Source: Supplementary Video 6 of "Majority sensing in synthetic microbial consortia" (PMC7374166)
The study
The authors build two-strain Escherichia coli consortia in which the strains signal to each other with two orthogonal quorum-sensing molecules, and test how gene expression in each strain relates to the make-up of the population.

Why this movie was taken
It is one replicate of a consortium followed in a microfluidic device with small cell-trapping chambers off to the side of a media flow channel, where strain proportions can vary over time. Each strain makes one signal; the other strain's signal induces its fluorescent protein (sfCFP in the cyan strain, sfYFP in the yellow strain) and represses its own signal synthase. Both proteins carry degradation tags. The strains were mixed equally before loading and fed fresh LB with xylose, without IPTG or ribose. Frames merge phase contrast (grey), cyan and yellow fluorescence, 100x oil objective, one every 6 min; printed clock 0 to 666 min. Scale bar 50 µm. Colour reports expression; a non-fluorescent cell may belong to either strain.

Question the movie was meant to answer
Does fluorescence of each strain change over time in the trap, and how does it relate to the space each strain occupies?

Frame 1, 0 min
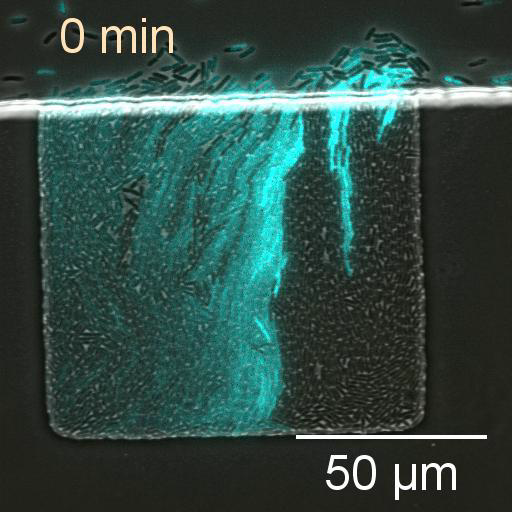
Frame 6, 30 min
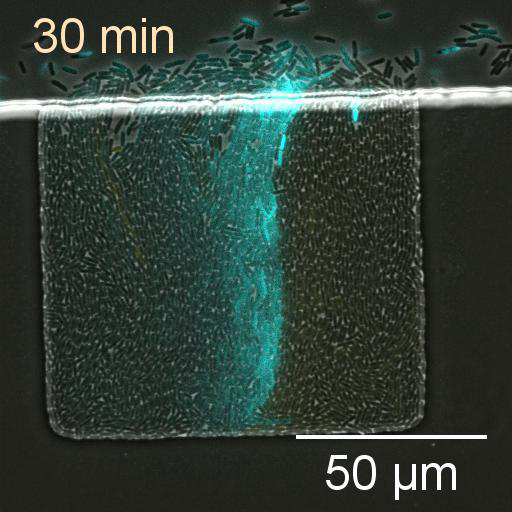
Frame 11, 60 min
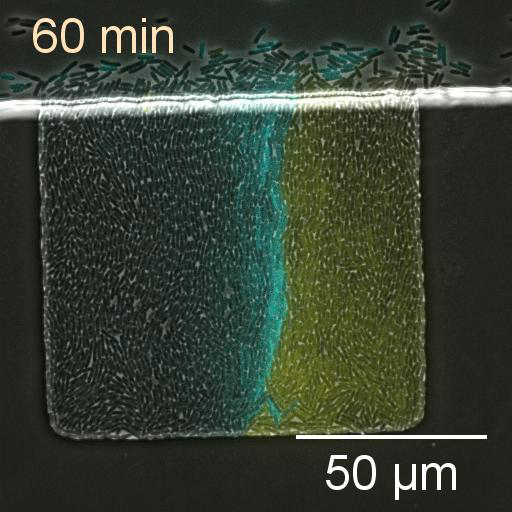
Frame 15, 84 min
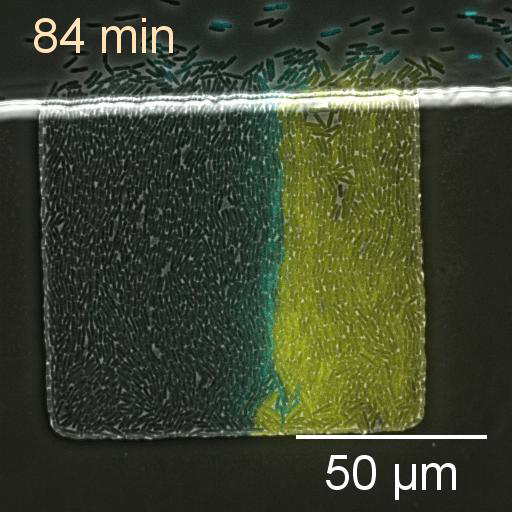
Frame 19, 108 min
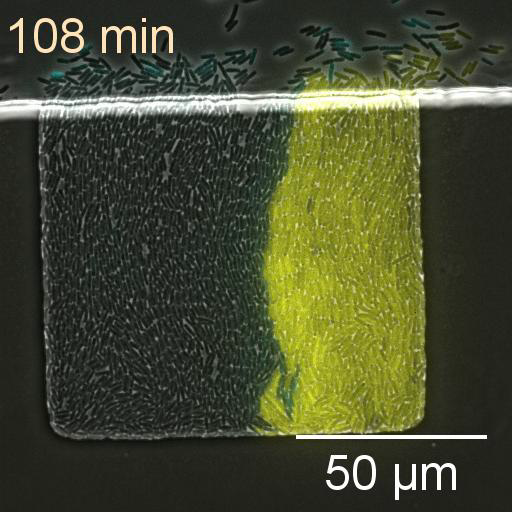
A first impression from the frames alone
The consortium flips its expression state while territory stays almost constant, starting from the opposite of its later rule. Frames: the cyan strain holds about 60% of the trap and expresses sfCFP at 0 min. By 132 min it is nearly dark and the smaller yellow strain is bright, with the main border hardly moved. Established from the background: each reporter reads the partner's signal, and the two strains repress each other's synthase. Inference: the start is either a relic of loading conditions, relaxing once fresh medium flows, or a state that a 60:40 ratio cannot hold. The flip therefore need not be a response to a changing ratio. The small dark files that drain from the cyan side, at least one of which turns sfYFP-positive, are a third candidate trigger, because they remove scattered producers of the signal that induces sfCFP.

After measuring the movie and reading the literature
Signalling bacteria switch roles with shares nearly unchanged
In one trap shared by two signalling E. coli strains, the bright strain went dark and the dark one lit up within about two hours while each strain's share of space barely changed, most likely because the state the cells arrived in was relaxing, though that cause was not tested directly.

The deciding experiment, traps at one ratio started in opposite states, does not exist here, so the cause below is inferred. The observation is firm, but for one trap.

In this circuit a strain glows when its partner's signal reaches it, so in a settled population the smaller strain should be brighter. The movie opens the other way round: cyan holds about two thirds of the trap and is lit, yellow is dark. Within two hours the colours reverse.

Territory does not explain it. The border sat at pixel 282 at the start, 280 at 84 min and 271 at 132 min, and the yellow block held 36-38% of the width. Counting stray files, yellow may have started near 33%, so it gained a little. Meanwhile cyan lost all its signal and yellow reached 118 units. Frame-repeat, clipping and background checks were clean.

Cyan was falling at frame 1, first far from the yellow block; yellow rose later, faster beside the border. That suits shrinking reach of the yellow strain's signal, then takeover by the cyan strain's, but no signal was measured.

All four minority-wins traps opened start cyan-lit and lose cyan early. In Video 2, where cyan is the minority, cyan drops by two thirds in 84 min, then holds a plateau to about 330 min, and yellow stays dark until cyan spreads. The early drop is shared; the end state follows ratio. Some measurements fit less well: the drop in Video 2 starts late, yellow in Videos 7 and 8 lags by 100 min or more, and cyan here begins brighter near the channel, against simple washout.

Strains are grown apart, pooled, loaded for up to an hour and left up to two more before imaging. The paper's equations, started cyan-lit at 36% yellow, reverse at fixed ratio in about two hours with an assumed dilution rate. That shows the ratio need not change, not that this happened. A ratio change before frame 1 remains the main rival.

The small dark files are real, and at least one is yellow strain, but they cover about 2% of the cyan side and cyan fell before they drained.

The paper reports the flip, credits it to yellow becoming a minority, yet plots cyan share falling from about 0.85 to 0.55 in 40 min. The border does neither. Moving intensity thresholds set strain identity; a fixed one shrinks falsely as cyan dims, but the authors' masks were not tested. Relaxation from a preset state is known from toggle switches. What remains is a modest caution about the first hours of these recordings.

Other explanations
1. DELAYED RESPONSE TO AN UNSEEN RATIO CHANGE BEFORE FRAME 1 (about 19%). For: up to 2 h unrecorded; stray files are still draining, and net yellow share shifts by about 5 points early. Against: needs a similar history in SV7 and SV8, which also start cyan-ON with cyan widespread. Not excluded.
2. RATIO CHANGE DURING THE FLIP (about 3%), the published description (yellow becomes the minority). Against: yellow 35.8-38.1% through 132 min, slightly gaining.
3. LOSS OF EMBEDDED YELLOW FILES (about 3% as main trigger). For: real, at least one is yellow strain, gone by about 54 min. Against: at most about 2% of the cyan-side box beside an intact yellow block; cyan falls in frames 1-3 while their area is unchanged. A local effect is possible.
4. CHANGE IN SIGNAL TRANSPORT OR FLOW without circuit relaxation (about 4%). No flow record; overlaps with the lead explanation.
5. IMAGING ARTEFACT (<1%): opposite changes in two channels, steady background.
TWO STABLE STATES AT THIS RATIO: not supported. The paper's model, as I solved it, gives two states only at 45-50% yellow with dilution set to zero.

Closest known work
PMC7374166 (source, opened): same flip and plot; it credits yellow becoming the minority, whereas the border shows near-constant shares.
PMC7290156 (opened by keyword) is the nearest independent paper: a toggle switch pre-set in either state, with conditions that forget the start and conditions that remember it. Same principle; differs in being one strain with external inducers.
PMC7228966 (opened by keyword): sender-receiver expression depends on distance in microfluidics; no such flip.
PMC8489724 (opened by keyword): models strain columns and fractions in traps; not this circuit's relaxation.
PMC5508549 (co-repressive consortia, bistability; title from the reference list) and PMC6858561 could not be opened; the former may already treat start-state dependence.
Left as new: one measured trap where a two-strain consortium reverses at nearly fixed territory, and the mismatch with the plotted strain fraction.

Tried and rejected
Repeated frames, clipping, background rescaling: not found. Embedded-file loss as main trigger: too small and too late. Two stable states: the paper's model has one at this ratio. Fixed colour threshold as a measure of share: shrinks as cyan dims. SV7 has a bluish background offset of about 13 units, so only trends were used; in SV2 the adaptive mask falls to 19-24% at 270-330 min as cyan dims, so area there is unreliable. Majority-wins movies are a weak control: different promoters and swapped colours. Searches on loading transients found nothing on point.

